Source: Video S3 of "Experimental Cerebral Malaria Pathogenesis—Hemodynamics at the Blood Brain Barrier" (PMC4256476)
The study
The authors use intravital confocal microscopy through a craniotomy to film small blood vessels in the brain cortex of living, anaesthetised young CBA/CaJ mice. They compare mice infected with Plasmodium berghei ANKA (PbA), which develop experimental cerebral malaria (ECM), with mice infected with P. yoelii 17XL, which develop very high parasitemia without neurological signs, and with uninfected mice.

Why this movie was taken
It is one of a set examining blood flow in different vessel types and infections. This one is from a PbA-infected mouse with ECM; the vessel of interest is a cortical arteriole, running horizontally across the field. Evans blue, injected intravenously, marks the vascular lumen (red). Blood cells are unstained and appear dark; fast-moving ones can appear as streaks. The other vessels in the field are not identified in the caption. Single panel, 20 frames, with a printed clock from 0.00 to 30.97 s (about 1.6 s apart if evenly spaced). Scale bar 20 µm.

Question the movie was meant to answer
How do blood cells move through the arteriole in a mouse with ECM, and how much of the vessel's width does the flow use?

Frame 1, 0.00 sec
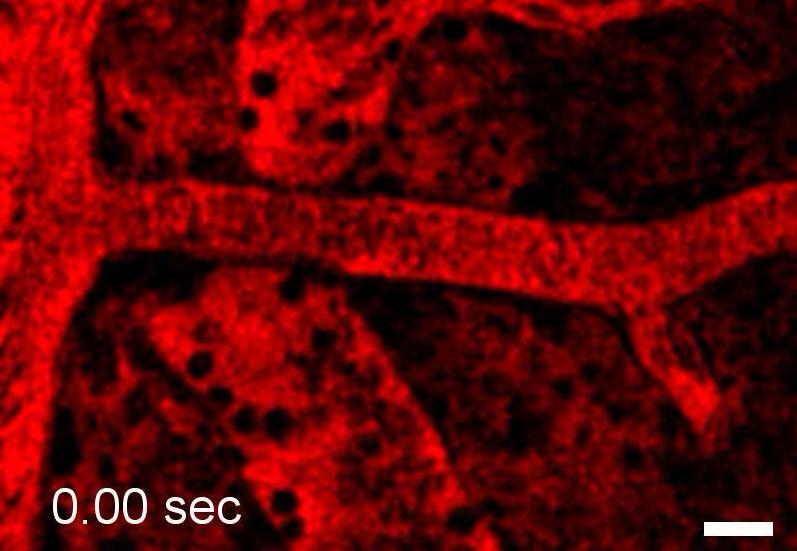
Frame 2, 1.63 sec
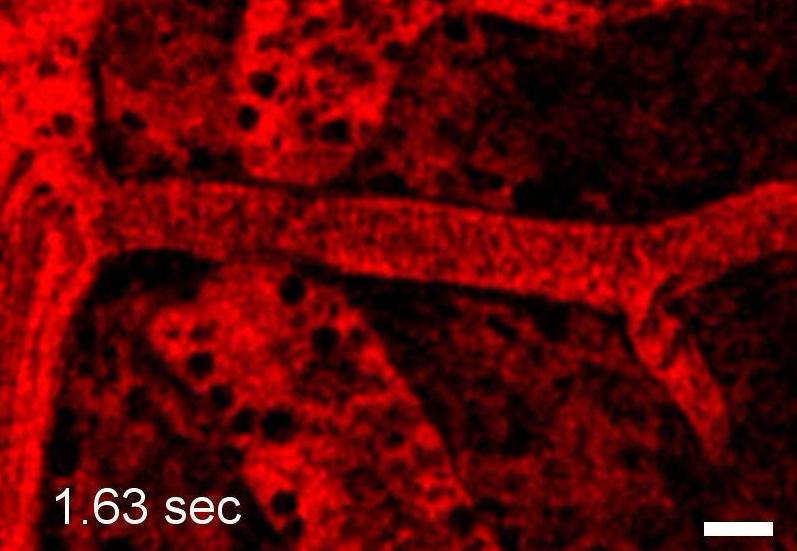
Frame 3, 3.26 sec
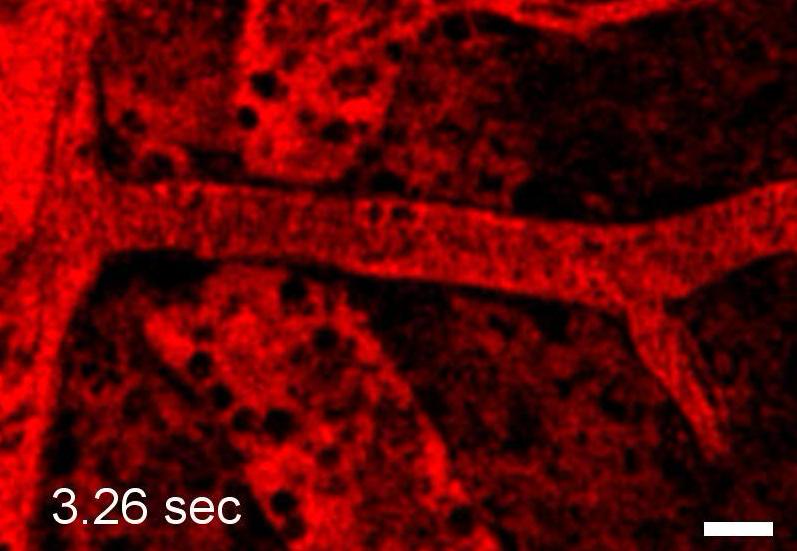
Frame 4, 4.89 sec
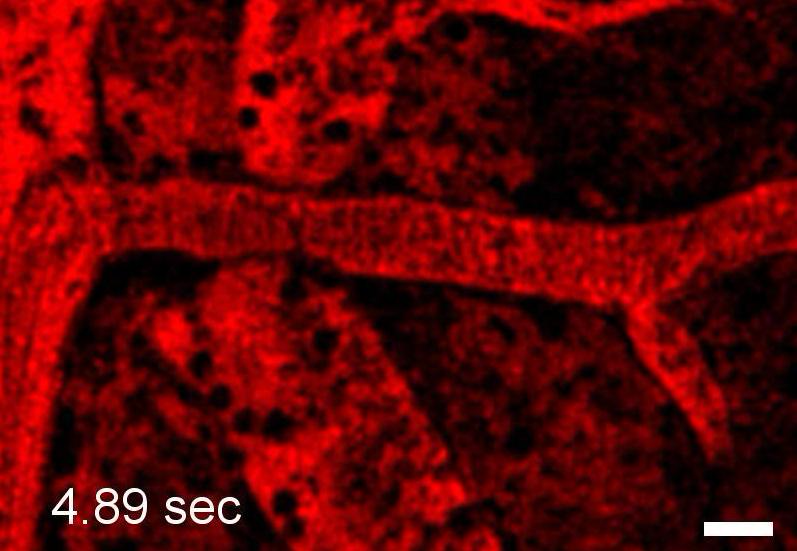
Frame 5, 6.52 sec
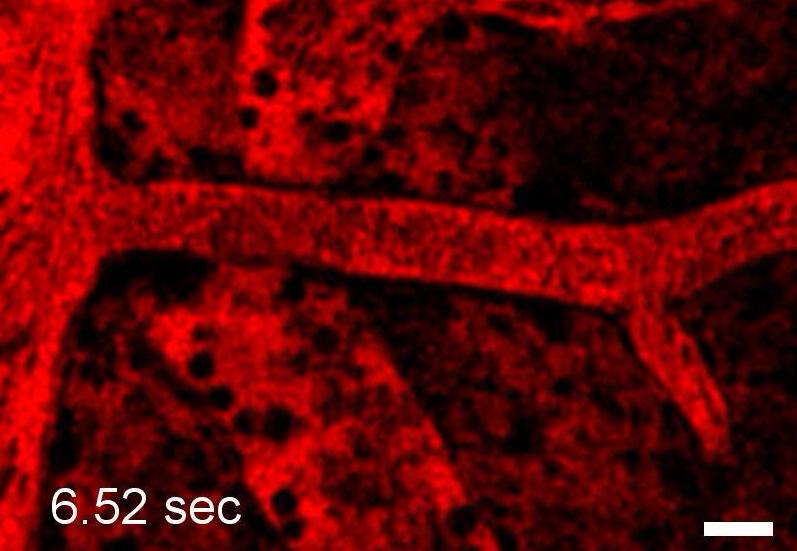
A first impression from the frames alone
The flanking vessel seems divided into a side with held cells and smooth plasma and a side carrying cells. The frames show most large round held cells lined up along one margin. Next to them, just below the arteriole, a smooth bright area stays poor in small moving profiles. The rearranging small profiles lie mostly toward the opposite margin. Held cells may shelter a plasma-rich, slow zone and confine red cells to part of the width, so this vessel would lose functional bore while the adjacent arteriole keeps all of its own. The notes report adhesion but not this side bias. Cell-free margins behind arrested leukocytes are known in ECM venules, so the geometry is the newer part.

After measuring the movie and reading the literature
Cell-free zone lies along one venule side
In a small brain vein of one mouse with cerebral malaria, moving blood cells kept away from the left side along part of its length, leaving a smooth bright zone beside stuck white cells; this is a lopsided example of the restricted flow the authors already reported.

What is missing comes first. This vessel has no wall label and no z-stack, so I cannot prove that the smooth zone lies inside it. Plasma speed cannot be measured here, and nothing tests whether stuck cells cause the zone. The one test that could be run, whether other cerebral malaria venules also keep the zone on a fixed side, came out against it.

What is seen is real but local. Below the arteriole, the right-hand lane flickers well above a noise model as cells pass, while the left zone stays at noise. The boundary is clear on the variance map, and drift, saturation and repeated frames do not explain it. In 8-um windows the quiet bright margin is wider on the left in 5 of 7 and on the right in 0 of 7, but it reaches 10 um in only 2 of 7.

Other parts of the claim weaken. About seven stuck cells lie left and three elsewhere, too few to show a preference; one sits in the moving lane. Above the arteriole the rule fails: moving cells persist on the left and the quiet patch is centre-right beside the crossing.

Quiet margins also appear in the venules of Videos S1 and S2, thinly in S12, and not in P. yoelii (0 of 22 windows) or uninfected mice (0 of 6), but their wider side varies along the vessel. S12, where the wall is labelled, is a warning: rims inside the wall are about 4-6 um, and broad still dye with round cells lies outside it. That dye is dimmer than plasma and set off by a dip; our zone is as bright as the lane's brightest plasma and has no consistent wall line. I favour the inside of the vessel, without proof.

The paper already reports the main fact: these venules have a leukocyte-lined margin free of red cells, leaving about 70% of the diameter for flow, while arterioles are spared (Figs 1 and S2). Our vessel uses about 57-80% in usable rows. Left as new is only the lopsidedness of one segment. Fig S2B already shows an off-centre lane, though the model figure draws a central one, and one-sided plasma layers are known near branches elsewhere. An optical plane grazing the rim near the crossing remains a serious rival. In sum: a real pattern in one segment, most likely a local variant of the paper's own result.

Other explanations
1) Oblique section, about 28%: the plane grazes a thin ordinary margin as the vein dips past the arteriole. For: one wide window is next to the arteriole and quiet plasma lies on both sides of the crossing; quiet side differs between segments. Against: the other wide window (17 um) is about 32 um further along the axis. One crossing only, no z-stack: untested.
2) Leaked Evans blue outside the wall, about 10%: in S12 broad static dye with round dark cells lies outside the CD14-labelled wall. Against: there the dye is about 0.5-0.65 of lumen brightness with a dip at the wall; here zone p95 is 171-221 against 105-175 mid-lane and continuous. A partial contribution is likely where dye is dimmer, because the width shrinks at stricter cut-offs. S1's wide flanks may also be leak.
3) Plasma-rich stream from a branch at the bright left tip (x about 165), about 7%: uneven layers at branches are known; no cells seen entering, flow direction unknown.
4) Drift, saturation or noise: rejected.

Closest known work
Nearest: PMC4256476 (source, opened): same red-cell-free leukocyte-lined margin, same size of restriction, same proposed cause. Left as new: only that in one segment the margin is on one side (5 of 7 windows).
PMC4222339 (opened, passages): same group, leukocyte adhesion reduces functional venule cross-section; no side bias in passages read.
PMC3486917 (opened, passages): leukocyte and platelet marginalisation and leak in ECM; no such geometry in passages read.
PMC4102563, PMC5131904 (opened, passages): adherent leukocytes in ECM brain vessels; no plasma-zone geometry in passages read.
PMC10944460 (opened, passages): infected red cells and reduced flow in large draining veins; different scale and mechanism.
PMC5038815 (opened, passages): wider cell-free layer on one wall near arteriolar bifurcations in rat muscle; same asymmetry in kind, different vessel and cause.
PMC4643016 (not opened, abstract only): perivascular CD8+ T cells in ECM; bears on rival 2.

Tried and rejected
Stagnant-plasma test by frame-to-frame correlation (lags 1, 2, 3, 5): near zero in zone, lane, tissue and arteriole, with no region registering as positive, so uninformative. Mid-height widths of 20-34 um rejected as merged with leaked dye. A check's loose widths in S1 and S2 suggested unequal sides, but the stricter test found mixed sides. A two-lane division of the whole vessel rejected: upper segment does not follow. Held-cell side bias not significant. Searches on asymmetric cell-free layers and arteriole-vein crossings gave no ECM precedent.

